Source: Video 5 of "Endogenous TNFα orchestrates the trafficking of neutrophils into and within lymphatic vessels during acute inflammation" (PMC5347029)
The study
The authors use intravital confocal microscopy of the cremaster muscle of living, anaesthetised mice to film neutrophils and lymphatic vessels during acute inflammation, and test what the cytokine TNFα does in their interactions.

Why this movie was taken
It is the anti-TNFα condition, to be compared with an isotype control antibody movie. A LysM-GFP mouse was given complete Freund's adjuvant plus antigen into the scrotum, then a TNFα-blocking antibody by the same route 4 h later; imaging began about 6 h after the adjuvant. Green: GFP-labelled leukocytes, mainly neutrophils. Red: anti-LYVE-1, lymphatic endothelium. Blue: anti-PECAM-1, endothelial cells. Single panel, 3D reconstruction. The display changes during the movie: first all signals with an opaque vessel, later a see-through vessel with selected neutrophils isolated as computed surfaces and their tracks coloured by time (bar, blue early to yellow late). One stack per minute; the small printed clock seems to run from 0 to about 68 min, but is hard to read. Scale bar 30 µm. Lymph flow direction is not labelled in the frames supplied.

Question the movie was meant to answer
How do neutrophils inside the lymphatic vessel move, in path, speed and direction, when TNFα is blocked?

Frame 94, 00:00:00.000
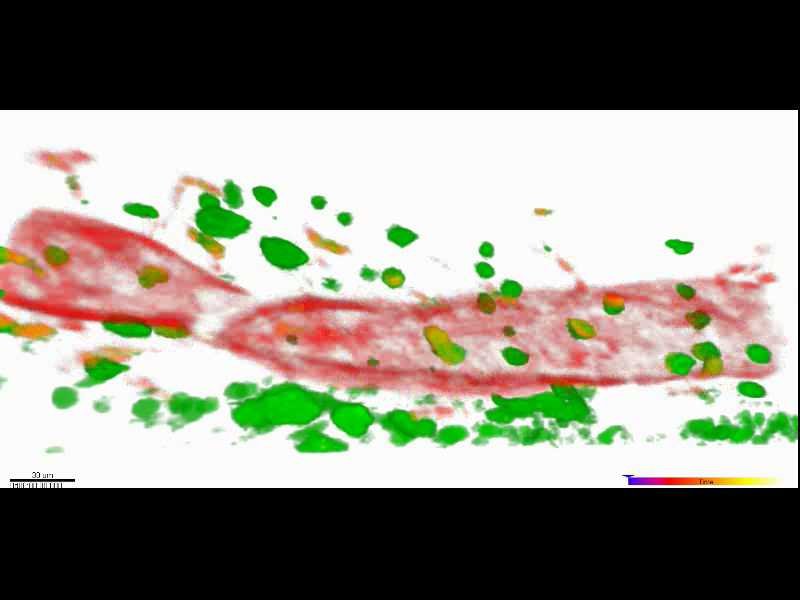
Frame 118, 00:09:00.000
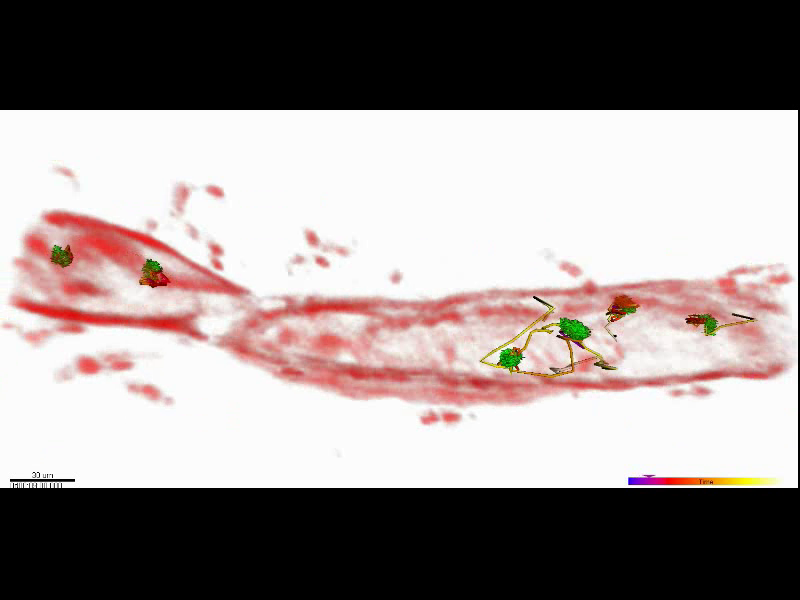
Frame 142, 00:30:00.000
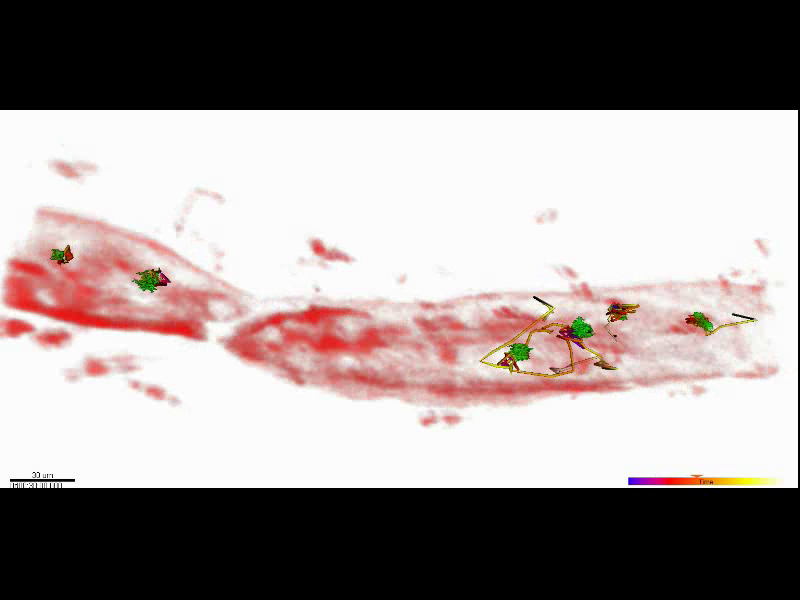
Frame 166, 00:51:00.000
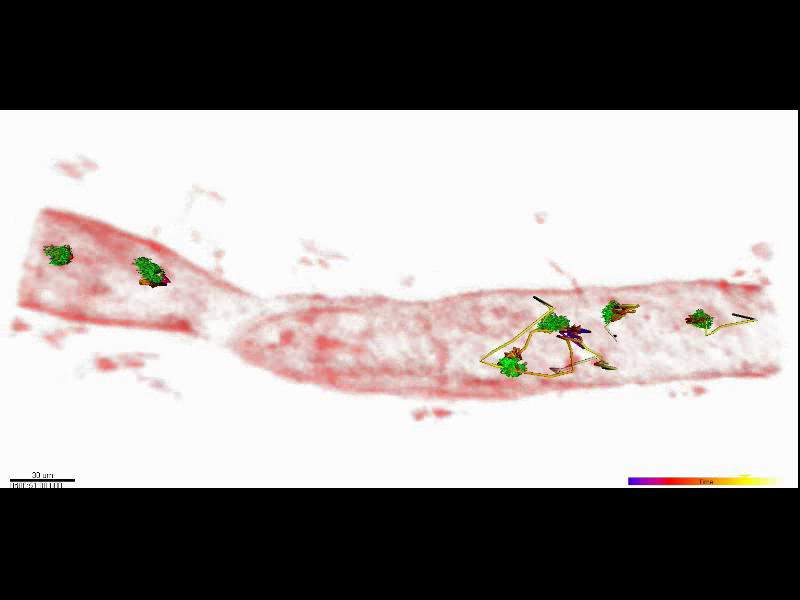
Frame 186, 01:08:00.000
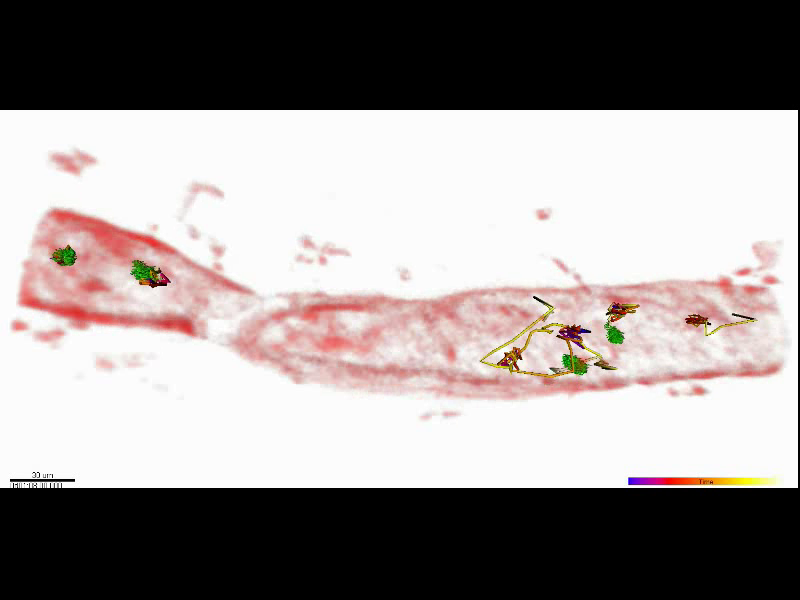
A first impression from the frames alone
Late mobilisation of neutrophils on one side of the narrowing only. Seen: all six cells hold within about 10 µm of their sites until about 40 min. All four main-segment cells then leave at different times (about 40, 51-53, 53 and after 61 min), while both narrower-segment cells stay put to 68 min. A uniform, constant drug effect would predict neither the late onset nor the difference between sides. Inference: waning blockade, a local chemokine or adhesion difference between two lymphatic segments, a flow change, or accumulated light exposure could release the cells. This matters because a single average speed would mix two states, arrest and burst. The sample is six cells in one vessel.

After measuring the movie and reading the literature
Stalled neutrophils in one lymphatic start moving late
In one lymphatic vessel of a mouse given a TNF-blocking antibody, four of six tracked immune cells sat nearly still for about 40 minutes and then left one by one, three clearly and one only slightly, while two cells beyond a narrowing stayed put; six hand-picked cells in one vessel cannot show that time or location caused this, and stop-and-start movement is already known for other immune cells in lymphatics.

Tests that would decide this could not be run: there is no second anti-TNF movie, only six author-selected cells, no flow label and no control for light or antibody age.

What is seen holds. After drift correction, the six selected cells stay near their sites for most of the first 40 min; C strays to about 13 µm around 37 min, and its early jump is my linking error. In the main segment, B leaves at about 40 min, A and D at about 53, and C makes a 10-13 µm exit after about 62. So 4 of 6 leave late, 3 clearly; the two left cells never do. Raw GFP shows cells leaving at matching times for A, B and D. A and B touch at 43-44 min, so identity afterwards is uncertain.

The two claimed patterns are weaker. The side difference, four of four against none of two, gives P = 0.067, and 0.20 without C. The main segment was perhaps not quiet either: of two touching, unselected GFP cells in or under its wall, at least one moved more than 35 µm between frames 19 and 37 (about 16 to 32 min) under either pairing, while another unselected cell stayed still throughout. The rendering cannot say whether these are luminal.

The controls cut both ways. Isotype cells move off early. With anti-ICAM-1 or anti-MAC-1, still and moving cells lie side by side, which fits patchy arrest without any boundary. But shared late departure appears in 0 of 4 other movies, and only about one cell there first departs late, so a time-linked release is not excluded. The four departures point in different directions, arguing against a flow surge.

TNF blockade lowers lymphatic ICAM-1 in this paper, so weak, intermittent crawling is a reasonable inference, not a shown cause. Intermittent arrest is already described for dendritic cells in lymphatic capillaries. The source draws these tracks in Fig. 5a but reports only whole-track averages.

One caution: the two cells that never leave still show an apparent path speed of about 3.0-3.3 µm/min in my tracking, from jitter, registration error and changing surface shape, against a pooled anti-TNF mean near 4. This comes from a compressed movie, not the authors' data.

I judge ordinary intermittent crawling with a chance split most likely (55%), time-linked release next (27%), a segment difference unlikely (8%). Displacement against time, by segment, for all cells in the original recordings would decide.

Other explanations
1. Something changing with time releases cells (waning block, light, tissue warming, rising chemokine), about 27%. For: 4 of 4 late departures, and absence of shared lateness in 4 of 4 other movies. Against: L1, L2 and one unselected cell have the same elapsed time and do not leave; at least one unselected cell moves early, if it is luminal. No dose, light or second-vessel test. 2. A real difference between segments (chemokine, adhesion, flow, valve), about 8%. For: 4/4 v 0/2. Against: P = 0.067 at best, the two still cells are about 40 µm apart in one place, one unselected main-segment cell also stays still, and I measured both segments at about 50 µm wide, so 'narrower segment' is not supported. No flow label, valve or chemokine marker. 3. Cell contact: B reaches A at 43-44 min and A leaves about 9-10 min later, about 5%. Against: C and D leave with no contact seen among selected cells. 4. Flow or contraction change near 53 min, about 3%: A and D start within minutes but in different directions; my width measure fails on the right, where the red signal fades, so it does not exclude this. 5. Linking or surface artefact as the whole cause, about 2%: raw GFP matches A, B and D.

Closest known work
Nearest: PMC6440485 (opened, passages): dendritic cells in mouse ear lymphatic capillaries, about 15% always patrolling, about 75% intermittent, about 10% arrested for 60 min. Same arrest-and-move behaviour and time scale; different cell and tissue, no TNF block. Left as new: only that neutrophils under TNF block do it in this vessel, with the four departures all late. PMC5347029 (source, opened): same tracks drawn, averages only. PMC8161367 (opened, passages): review, leukocytes arrest or patrol in capillaries and flow is higher in collectors; no neutrophil onset times. PMC6546724 (opened, passages): review of neutrophil lymphatic migration; no late release or segment difference in passages read. Five searches (openings only) gave no report of late release under TNF block.

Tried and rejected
Linking error as the source of late moves: rejected for A, B and D by raw GFP; C untested there. Drift: rejected by registration of each segment, and L1 and L2 do not move with the others. C's early jump: my tracker's error, discarded. Vessel width: medians near 50 µm in the left and mid-main parts with SDs up to 11 µm; the right part fails, so no conclusion on contraction. Movies 4, 6, 7 and 8 were tracked without drift correction, in displayed steps rather than minutes, with fragmented tracks, so only rough onset and presence of still cells were used. My earlier wording that two unselected cells each travelled about 37 µm was too strong, because the cells touch; replaced by both pairings. Movies 1-3 not opened (TNF-stimulated, no blocking antibody).

